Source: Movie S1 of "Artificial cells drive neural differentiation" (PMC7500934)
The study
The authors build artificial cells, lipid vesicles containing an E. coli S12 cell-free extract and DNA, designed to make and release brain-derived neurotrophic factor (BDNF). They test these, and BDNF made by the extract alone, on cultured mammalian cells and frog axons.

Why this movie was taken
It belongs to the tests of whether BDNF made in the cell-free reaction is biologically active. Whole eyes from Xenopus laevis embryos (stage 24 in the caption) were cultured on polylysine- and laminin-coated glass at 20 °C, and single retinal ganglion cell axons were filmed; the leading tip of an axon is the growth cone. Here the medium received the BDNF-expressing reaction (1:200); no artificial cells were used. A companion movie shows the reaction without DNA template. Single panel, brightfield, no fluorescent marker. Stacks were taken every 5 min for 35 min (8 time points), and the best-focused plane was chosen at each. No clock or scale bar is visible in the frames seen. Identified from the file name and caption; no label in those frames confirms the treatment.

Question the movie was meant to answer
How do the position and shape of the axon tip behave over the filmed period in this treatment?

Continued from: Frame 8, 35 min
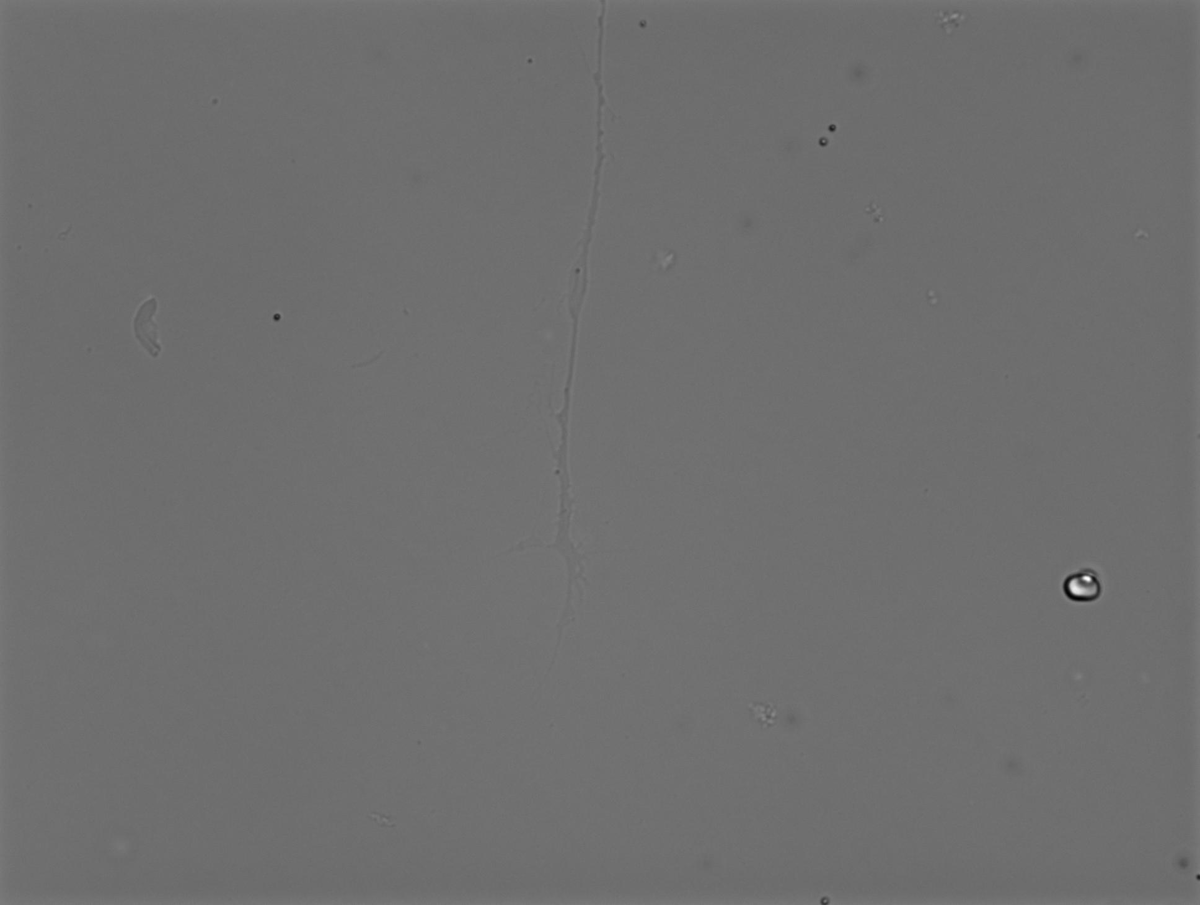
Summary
A retinal ganglion cell growth cone extends an axon by testing laminin with actin-rich filopodia. Adhesion is thought to let microtubules and cytoplasm turn a favoured route into shaft. From 0 to 10 min this growth cone mainly rearranged its filopodia, and its centre hardly moved. From 15 min the forward arm broadened past the old branch point, turning slightly away from the left arm. That arm thinned but persisted as a long filopodium until 20 min, and faded only by 25 min, when the forward process had become shaft with a small growth cone at its end. The tip paused around 30 min while the shaft behind it straightened, then stepped forward by 35 min and rebuilt a filopodial fan. Meanwhile two granules and, from about 10 min, a flat swelling moved along the shaft toward the tip. The shaft stayed continuous throughout.

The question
The tip advanced intermittently and kept remodelling without collapse. The point where its filopodia diverge gained slightly less than the width of its original filopodial fan. Its shape changed from a multi-filopodial fan (0–10 min) to a forward process that forks into fine filopodia beside a thinning left arm (15–20 min), a small growth cone (25–30 min) and a renewed fan (35 min). The movie answers the descriptive question clearly for net advance. Shape and timing can be followed throughout, but least surely at 15–20 min, when contrast is lowest. It does not show that BDNF caused the advance. There is no pre-treatment baseline, and the axon in the no-template movie also extends, by roughly half to two-thirds as far if the magnification is the same. One axon per condition cannot tell that difference from ordinary variation.

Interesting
1. The new shaft follows roughly the line of a forward arm already present at 0 min, opposite the left arm. Its tip filopodium lengthened, shortened and then regrew before the arm was consolidated. The route may thus have been chosen among existing arms rather than newly made. Confidence is moderate, given the 5 min gaps. Test: image labelled actin and EB1 comets every few seconds.

2. A swelling about twice the local shaft width travelled toward the tip from 10 to 35 min, past side protrusions that stayed fixed, and largely overtook the shaft granule. Both granules also made net progress, the distal one farther, in separate bouts and with slight slips back at 35 min. I am fairly sure of these movements, not of their mechanism. In young rat neurons, actin waves widen neurites and increase microtubule-based transport (PMC4805541), although another study found that they do not boost outgrowth (PMC5741660). Whether this swelling is such a wave is a guess; it had not reached the growth cone by the end. Test: label actin, EB1 and mitochondria or lysosomes together.

3. The distal shaft shifted sideways and straightened between about 10 and 35 min, mostly at 10–15 and 20–25 min, leaving faint adherent traces along its former path. Growth-cone pulling or shaft contraction could have peeled it from weak adhesions. Confidence is high for the straightening, low for the cause. Test: traction-force imaging, laser cutting of the shaft, or myosin II inhibition.

